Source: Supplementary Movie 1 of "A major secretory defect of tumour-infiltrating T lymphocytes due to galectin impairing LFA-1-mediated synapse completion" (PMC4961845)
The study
The authors isolate human CD8 tumour-infiltrating T lymphocytes (TILs) from tumour ascites and compare their function and contacts with target cells with and without removal of the sugar-binding protein galectin from their surface (for example with the sugar LacNAc).

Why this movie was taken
It is the untreated condition of an adhesion test. TILs from patient LB3450 (CFSE, green) interacted for 30 min with superantigen-pulsed EBV-transformed human B cells (CMTMR, red), which had been left to attach to the poly-D-lysine-coated floor of a microfluidic chamber. Warmed medium is flowed through at a pressure raised in 0.1 bar steps up to 2 bar; the movie starts at 0.5 bar. Single panel, fluorescence video microscopy at 30 °C, one frame every 4 s, 74 frames. Colours mark cell type only. Scale bar 10 µm.

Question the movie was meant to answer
How do contacts between untreated TILs and their targets respond to increasing flow, and at what pressure, if any, does each TIL detach?

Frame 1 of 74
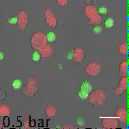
Two cell types are joined here: CD8 TILs, small and CFSE-labelled, and larger CMTMR-labelled B cells that hold onto the coated floor and act as anchored targets. Superantigen clamps MHC class II on the B cell to the TIL's receptor. In other T cells, receptor signalling then activates the integrin LFA-1, which binds ICAM-1 on the target while actin braces and spreads the contact into a synapse. These TILs still carry their surface galectin, which could crosslink sugars on receptors and integrins and hinder that step. Rising flow drags on each TIL, so the pressure at which it leaves estimates how strong its bond is.

At 0.5 bar, after 30 min of contact and an earlier ramp, many TILs still sit against B cells. One abuts the flank of an elongated target, two border a B-cell pair, and a dimmer one presses on a small target. Most stay rounded, with narrow contacts, which may mean limited spreading, though resolution is coarse. Others stand clear of any B cell, including one beside the lower-left target; these probably stick to the floor itself, so their loss would not report synapse strength. A single frame cannot separate firm conjugates from mere neighbours; the flow will.

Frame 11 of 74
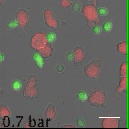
Flow is now pulling weak bonds apart. Of the two TILs clustered beside the lower-right B cell, the larger one leaves at 0.6 bar: its upstream end draws into a point, it slips past the B cell's downstream side, and it is gone by 0.7 bar. The point is probably a last membrane tether. Its slip of about one cell length in 4 s is too slow for free drift, so brief bonds to the B cell, its neighbour or the floor probably dragged on it. Because it touched both cells, this loss is not a clean synapse rupture. Its partner stays next to the B cell.

The TIL below the B-cell pair stretches downstream with its upstream end still held, so that anchor resists the drag. The TIL on the upper-left target swings downstream but keeps its contact. Most other TILs hold, including those away from any B cell, which supports floor adhesion. At least one B cell, near the lower-right edge, has also left.

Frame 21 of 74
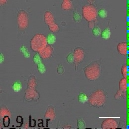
Drag is now stretching attachments more often than breaking them, and one TIL–target contact appears to fail at 0.9 bar. The TIL on the upper-left target lengthens with the flow until only its upstream end stays against the B cell. It holds there into the first moments of 0.9 bar, then vanishes, and 4 s later an elongated TIL, probably the same cell, lies about 11 µm downstream. That is too short a trip in 4 s for free drift, so a membrane tether or fresh floor contacts probably slow it. The B cell stays put, so the bond between the cells most likely failed.

The TIL below the B-cell pair extends into two lobes with its upstream end still held, although this could be two TILs in line. The bright TIL downstream of the upper-right target shifts by a few micrometres, upstream end pointed, while a dim TIL creeps along clear of any target. Membrane yielding or sliding anchors could explain both. Most other contacts hold.

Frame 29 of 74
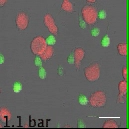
Tethers now let several TILs yield without leaving, while anchorage of the targets starts to fail. The bright TIL downstream of the upper-right target creeps another 3 to 4 µm, its pointed upstream end now continuing as a faint thread several micrometres long. This favours a membrane tether, which probably lengthens as membrane peels from the cortex. The dim TIL upstream of the same target slips about 4 µm at 1.0 bar, also trailing a tail.

The elongated TIL that probably left the upper-left target is swept away within 4 s at 0.9 bar, so its new hold was weak. The TIL below the B-cell pair narrows further between its lobes, making two linked TILs more likely.

Two B cells, at lower left and near the lower edge, go at 1.0 bar. The first briefly leaves an unlabelled outline, from rupture or from departure between channel exposures. The TILs beside the B-cell pair and the small target hold to 1.1 bar.

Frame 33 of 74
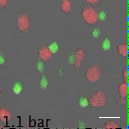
At 1.1 bar the B cells' hold on the floor fails before one TIL's grip on its target. The elongated B cell slides downstream, then leaves within 4 s, as does the larger cell of the pair. Just before leaving, each shows an outline offset upstream of its CMTMR signal. Movement between exposures explains this, and makes departure likelier than rupture for the earlier empty outline too.

The TIL wedged among the three B cells loses two neighbours but stays on the third, swinging about 4 µm around its flank. That remaining contact is therefore a real bond, one that can pivot; the other two broke or were never firm.

The two lobes below separate into bodies each about the size of a whole TIL, so they are probably two TILs rather than one cell pulled in two; the upstream one still reaches the remaining B cell. The bright TIL's thread lengthens by about 2 µm while its far end stays put away from any target, probably a membrane tether held by the floor. The dim TIL beside the upper-right target is swept away early. The small target's TIL holds.

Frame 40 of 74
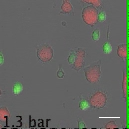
One TIL–target bond now breaks cleanly. The TIL that had lost two of its three B cells slides around the last one at 1.2 bar, staying in contact for about 9 µm over 16 s until it lies directly downstream. It is gone 4 s later, as the pressure reaches 1.3 bar, while the B cell stays put. A contact that migrates like this probably rolled or slid on bonds that broke and reformed, rather than being locked in a broad synapse; once downstream, drag pulled straight on it.

The two TILs below that B cell disappear together at 1.2 bar. A narrow gap has just opened between the upstream one and the B cell, so its contact also fails with the target in place; their joint departure suggests a thin link between them or a hit by something drifting past. The swinging TIL was still several micrometres away on the other flank. The upper-left B cell and one near the lower-right edge also leave the floor.

The TILs on the small target, the upper-right target and beside the lower-right B cell remain at 1.3 bar. The bright tethered TIL creeps another 2 µm, and the dim lone TIL trails an upstream tail. The sharper outlines and fainter CMTMR probably reflect focus drift, not dye loss.

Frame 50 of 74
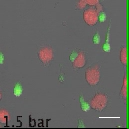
The remaining bonds now bend rather than break: no tracked TIL leaves between 1.3 and 1.5 bar, so those left are probably the most firmly held. The bright tethered TIL stops creeping. Its thread, over 10 µm long, now carries CFSE and thickens near a slightly smaller body, suggesting that cytoplasm has entered it. This corrects my picture of a bare membrane tether, although refocusing helped reveal the dye.

The TIL beside the lower-right B cell shows an arm several micrometres long, pointing upstream and away from that target. If the arm belongs to it and is not a second TIL, the floor probably shares its load. The small target rounds up, its upstream end retreating, while its TIL stays on the upstream shoulder. Drag there pushes the TIL onto the B cell, so its persistence is a weak test of the synapse.

The TIL on the upper-right target holds, perhaps partly sheltered as B cells shift in from upstream. Targets still fail: one near the lower-right edge leaves around 1.3 bar, and the B cell upstream of the former pair and left of the upper-right target, stretched from a neck, goes at 1.5 bar.

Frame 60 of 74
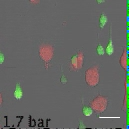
The upper-right target now fails before its TIL does. At 1.7 bar this B cell and those piled upstream leave within 8 s, yet the TIL stays within about 2 µm of where it sat. It must have another anchor, most likely the floor, so its survival through earlier steps does not measure its synapse, as I had implied.

The TIL beside the lower-right B cell settles another 2 to 3 µm downstream, still touching that target, as its arm thins to a faint upstream thread and its body rounds. That makes the arm its own, probably emptied as cytoplasm drained back. The bright tethered TIL's thread also thins while its base widens into a cone. The TIL next to it creeps about 5 µm, trailing a fine thread.

The small target's TIL increasingly overlaps its B cell, consistent with drag pressing it on. No tracked TIL detaches, whereas a B cell at lower left goes at 1.7 bar.

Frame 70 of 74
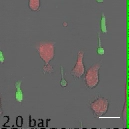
The last tracked TIL–target contacts in view fail at 1.8 bar, with their targets still anchored. The small target's TIL slides downstream over the B cell, its upstream end drawn to a point, and is then lost, as is the TIL beside the lower-right B cell, both within the same 8 s. The first cell was therefore travelling across its target, not simply being pressed onto it as I had suggested. The second also had an upstream thread, so its loss required that anchor as well as the target contact to fail.

The bright tethered TIL leaves slightly earlier, its thread going with it. Its neighbour and the dim lone TIL instead round up on distinct threads, and the TIL left by the upper-right target narrows yet holds to 2.0 bar. None touches a B cell, so these survivors report floor adhesion.

The small target stretches about 3 µm behind a held upstream neck, while the right-edge B cell leaves at 1.9 bar.

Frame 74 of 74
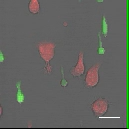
The remaining cells now hold against the strongest flow tested, and over these last 16 s at 2.0 bar no tracked TIL leaves. The TIL left by the upper-right target creeps only about 1.5 µm downstream and tapers, as if sliding on a yielding anchor. The two rounded TILs stay put on threads of nearly constant length, so drag is probably balanced by tension in the thread and its floor anchor. The topmost B cell, a late arrival from upstream, also slips about 2 µm, while the other targets mostly hold.

No surviving TIL visibly touches a B cell, so this persistence reports floor adhesion. Across the movie, the clearest TIL–target losses came at 0.9, between 1.2 and 1.3, and at 1.8 bar, with another at 1.2 bar from a TIL that may have been linked to a second one; the 0.6 bar loss was ambiguous, and other contacts ended when the target itself left. Untreated synapses thus failed over a wide range, all below 2 bar. Whether surface galectin weakened them needs the LacNAc-treated comparison; this movie alone cannot show it.

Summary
Superantigen joins CD8 TILs to floor-anchored B cells, and flow loads each bond until the TIL slips, tethers or leaves, or its target's floor anchorage fails. From 0 to about 80 s (0.5–0.9 bar), one larger TIL leaves at 0.6 bar. The TIL on the upper-left target then stretches and comes off at 0.9 bar. By 156 s (1.3 bar), several B cells have been swept away. Two TILs in line below the B-cell pair go together at 1.2 bar. Another TIL survives losing two of its three neighbouring targets, pivots around the last and then leaves it. Between 1.3 and 1.7 bar (to 236 s), no tracked TIL leaves, though cells stretch, slide and draw out threads, and more B cells go. At 1.8 bar (by 256 s) the last two tracked contacts fail while their targets stay. At 2.0 bar (292 s), several TILs remain, some on threads, none visibly touching a B cell. Floor adhesion, possibly to the poly-D-lysine coating, probably holds them.

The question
Partly. Untreated contacts fail over a wide range: the clearest TIL losses with the target still in place are at 0.9 bar (by frame 21), between 1.2 and 1.3 bar (by frame 38) and at 1.8 bar (two TILs, by frames 64 and 65). A further loss at 1.2 bar (by frame 36) is less clean, because that TIL may have been linked to a second one, and the 0.6 bar loss is ambiguous, because that TIL also touched another. Several TILs cannot be scored: some contacts ended when the B cell left, one of the 1.8 bar TILs also had an upstream anchor, and survivors at 2.0 bar (frame 74) report floor adhesion. A pressure therefore cannot be assigned to each TIL, and few events are usable. In the companion LacNAc movie about five TILs still touch B cells at 2.0 bar, against none here. That fits firmer contacts after galectin removal, but it is one field per condition, the treated field is more crowded, and at least one of its TILs also hangs on a thread.

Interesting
First, TILs draw threads over 10 µm long, at least one carrying CFSE (frames 43–62). These may be membrane tethers that cytoplasm enters, letting the cell body yield while its anchor holds; rolling leukocytes form thin tethers up to about 20 µm long (PMC8230032). I am confident of the threads, less of their makeup. Membrane and F-actin labels, with latrunculin, would test it.

Second, some contacts migrate before failing: one TIL moved about 9 µm around its B cell in 16 s, mostly at 1.2 bar, and another crossed its target before leaving at 1.8 bar. This could mean bonds that break and reform, rather than a locked synapse. A TIL in the LacNAc movie also travels around its B cell, so such sliding is not peculiar to untreated cells. I am fairly sure of the movement but not of its cause. Labelled LFA-1 and receptor, with LFA-1 blockade or no superantigen, would test it.

Third, the B cell remaining from the pair grows a downstream string of CMTMR-labelled material, from about frame 51 to the end. It could be pulled-out membrane, blebbing or fragments from damage. A much longer CMTMR-labelled strand is drawn downstream beside a B cell in the LacNAc movie, which favours pulling by flow. I am sure it is there but unsure what it is. Annexin V and a viability dye, with B cells flowed alone, would separate these.

